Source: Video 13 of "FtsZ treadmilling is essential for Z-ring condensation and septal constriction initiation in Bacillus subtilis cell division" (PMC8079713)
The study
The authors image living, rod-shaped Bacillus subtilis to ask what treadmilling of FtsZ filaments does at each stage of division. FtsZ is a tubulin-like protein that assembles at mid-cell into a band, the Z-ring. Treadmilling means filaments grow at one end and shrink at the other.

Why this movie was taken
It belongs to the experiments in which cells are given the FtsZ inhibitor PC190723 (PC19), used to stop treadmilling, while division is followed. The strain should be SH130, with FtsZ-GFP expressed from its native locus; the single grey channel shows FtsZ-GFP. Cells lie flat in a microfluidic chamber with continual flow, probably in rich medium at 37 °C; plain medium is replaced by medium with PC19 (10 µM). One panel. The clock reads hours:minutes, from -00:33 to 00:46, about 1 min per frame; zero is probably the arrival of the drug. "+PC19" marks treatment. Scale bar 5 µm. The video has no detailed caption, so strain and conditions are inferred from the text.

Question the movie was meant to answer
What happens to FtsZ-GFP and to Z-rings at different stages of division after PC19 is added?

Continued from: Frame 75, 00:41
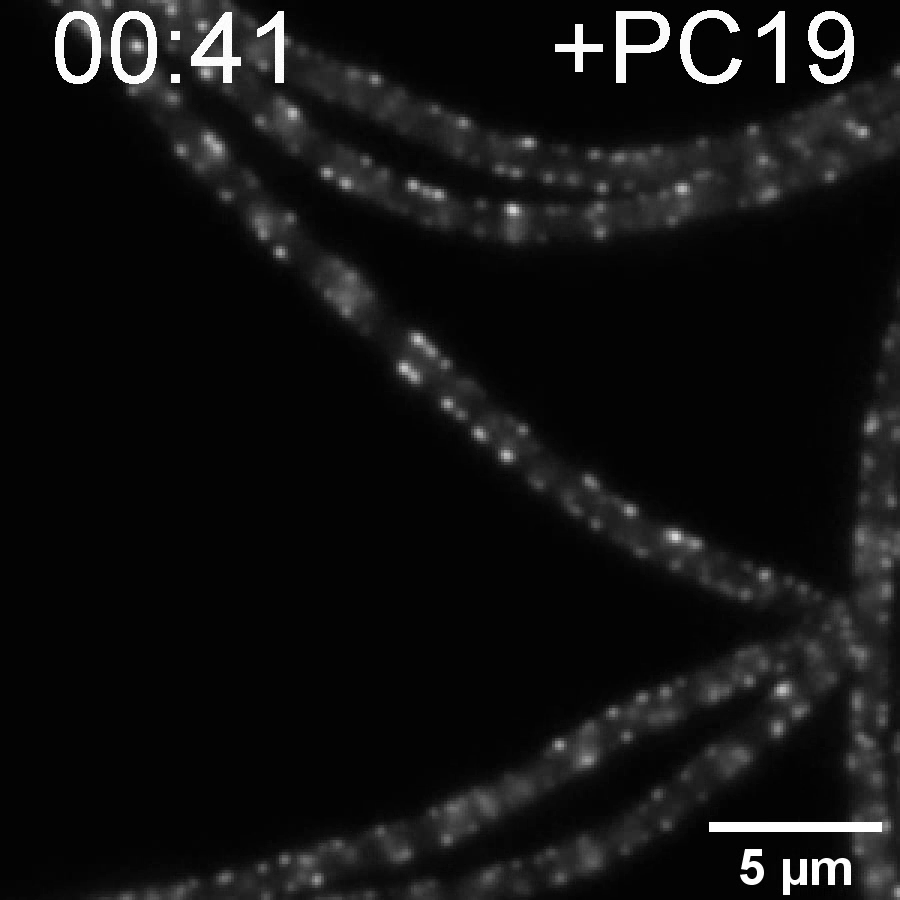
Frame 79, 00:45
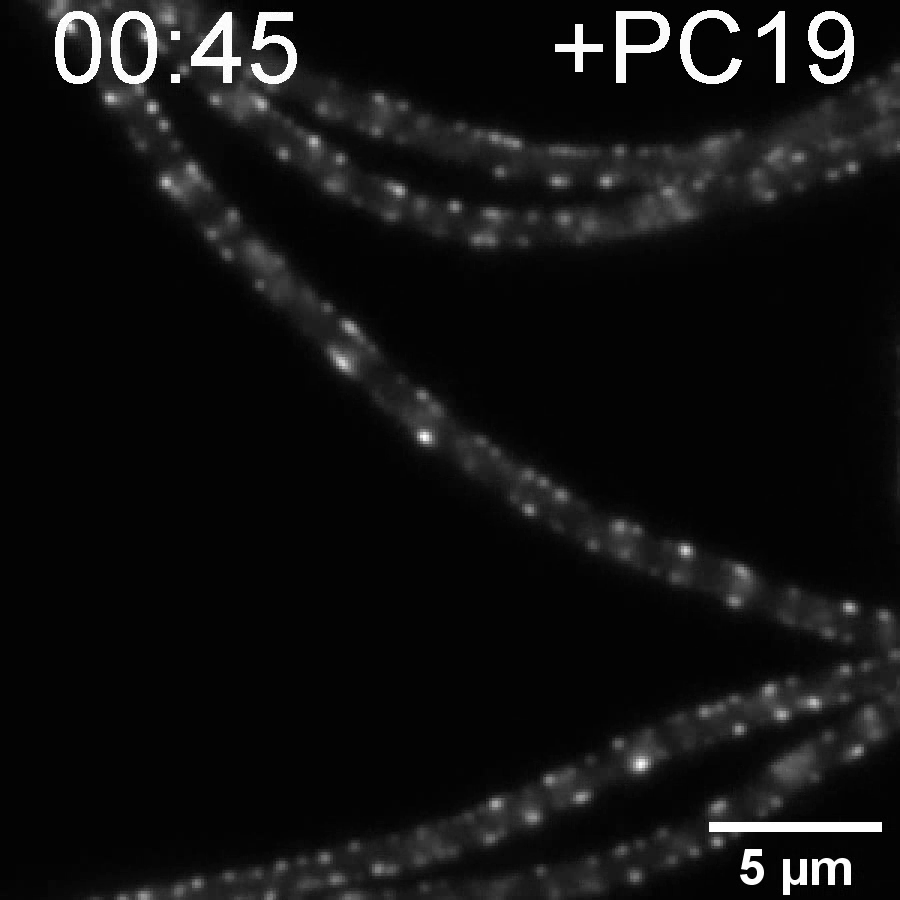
PC19-treated FtsZ keeps exchanging between edge foci, short streaks and partial bands, and none becomes an even ring by 45 minutes. Near the bend, a one-sided edge streak spreads across the cell by 00:44 and forms an uneven bar by 00:45, so filaments can still reach around part of the circumference. One frame cannot show whether it will hold. Other sites change in the opposite direction: the upper bundle's narrow band loses its bright edge by 00:42 and splits into edge foci. The arm's paired axial streaks shrink mostly to one bright focus, while the adjacent hazy patch becomes edge streaks. My earlier reading of stable axial bundles is therefore weakened; drug-stabilised polymers probably still rearrange or turn over, without organised condensation.

Elongation continues, with two sites along this arm separating from about 9.3 to 10.2 µm. The bend and the chain are pushed out of view, so closure of the late rings remains unconfirmed.

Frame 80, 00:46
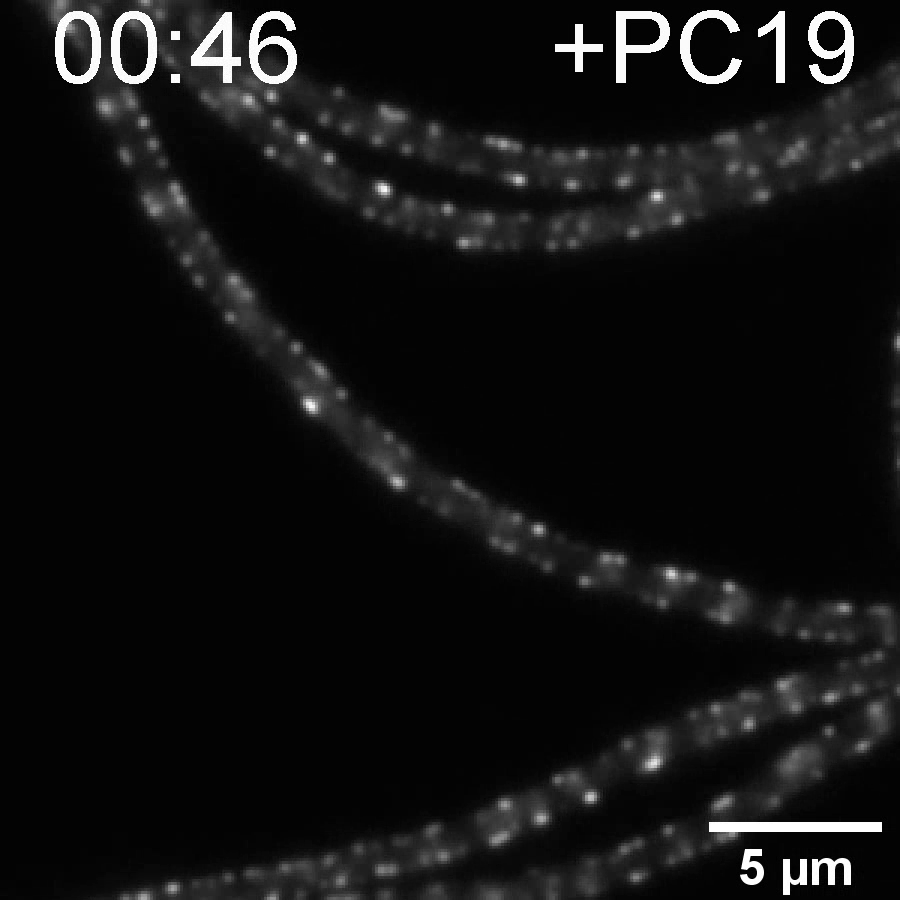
PC19-treated FtsZ is still rearranging without condensing at the end of the movie. The uneven bar nearest the bend loosens within a minute into a broader patch between edge foci, so it did not hold. Farther along that arm, a pair of short edge streaks becomes unequal, one contracting to a bright focus while the other dims. In the neighbouring arm, a bright edge focus gains a patch reaching across the cell, so local accumulation continues too. Drug-stabilised polymers probably still exchange or shift, but nothing bundles them into a ring.

Elongation continues: three sites along the first arm span about 11.7 µm, up from 11.4. The arm bows sideways by roughly 1.5 µm, probably because growing cells are confined against one another.

Overall, new rings never matured here under PC19, whereas the three rings that stayed compact all narrowed, two quickly and one slowly, and another full-width ring became uneven without narrowing. This fits treadmilling being needed for condensation but dispensable once constriction is established, although septum closure was never confirmed.

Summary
FtsZ filaments gather loosely around the membrane, condense into a Z-ring, and the ring narrows as the septum grows inward. Before the drug (-00:33 to 00:00), growing cells did this continually: a loose cluster became a sharp ring within about 7 minutes, other early bands loosened again, and a nearly closed ring faded. By 00:01 under PC19, FtsZ had redistributed from the dispersed pool into foci along every cell, probably stabilised short polymers. Afterwards FtsZ formed edge pairs, streaks and uneven bars, but none became an even, lasting ring.

Condensed rings followed different courses (widths include blur). The circled ring narrowed slightly before the drug, from about 1.1 to 0.9 µm, then to 0.55 µm by 00:14 and a compact focus by 00:17. The chain's upper ring was also constricting before the drug, from about 1.0 to 0.8 µm, and shrank to a focus by 00:14. Its lower ring, full-width at about 1.1 µm when the drug arrived, narrowed slowly from about 00:10 to 0.83 µm by 00:27. A fourth full-width ring, in the neighbouring cell, became uneven and did not narrow. Elongation slowed briefly at the switch, then continued: spacing between the chain's rings grew from about 5.7 to 13.3 µm by 00:31.

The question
The movie answers this partly. It is clear that PC19 scatters FtsZ and prevents new ring condensation (00:01 to 00:46), in contrast to the frames before treatment. Rings already constricting when the drug arrived keep narrowing (00:04, 00:14, 00:17), and one full-width ring narrows only slowly (00:12 to 00:27), while another loosens. This fits treadmilling being needed for condensation but dispensable once constriction is under way, and agrees with other B. subtilis work in which early rings disintegrate and later ones finish when FtsZ dynamics are disturbed (PMC7921118). Minute sampling cannot show treadmilling stopping, septum closure was not confirmed, and only three established rings could be followed well; the fourth was partly hidden.

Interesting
FtsZ still gathered near the middle of the chain's growing region, as edge pairs lasting several minutes (00:25 to 00:37). Placement may therefore survive when condensation fails. Confidence is moderate; imaging PC19-treated *min* and *noc* mutants with a DNA stain would test it.

Two rings that were full-width at drug arrival diverged: the chain's lower ring began narrowing slowly after treatment, whereas the neighbouring cell's ring became uneven. Full-width rings may differ in whether the septal synthases have arrived, and those that constrict without treadmilling may do so slowly; PBP2B is known to move more slowly under this drug (PMC10994842). Confidence is moderate for the slow narrowing and low for the cause, from one ring of each kind. Imaging FtsZ with labelled PBP2B, plus pulses of fluorescent D-amino acid before and after PC19, would test it.

FtsZ foci and bands kept changing brightness and shape after 00:37. Stabilised polymers may still exchange subunits, break or diffuse without treadmilling. Confidence is high for the rearrangement but low for its cause, since focus and cell rotation could contribute. Photobleaching recovery and single-molecule tracking at one-second intervals in PC19 would separate these.

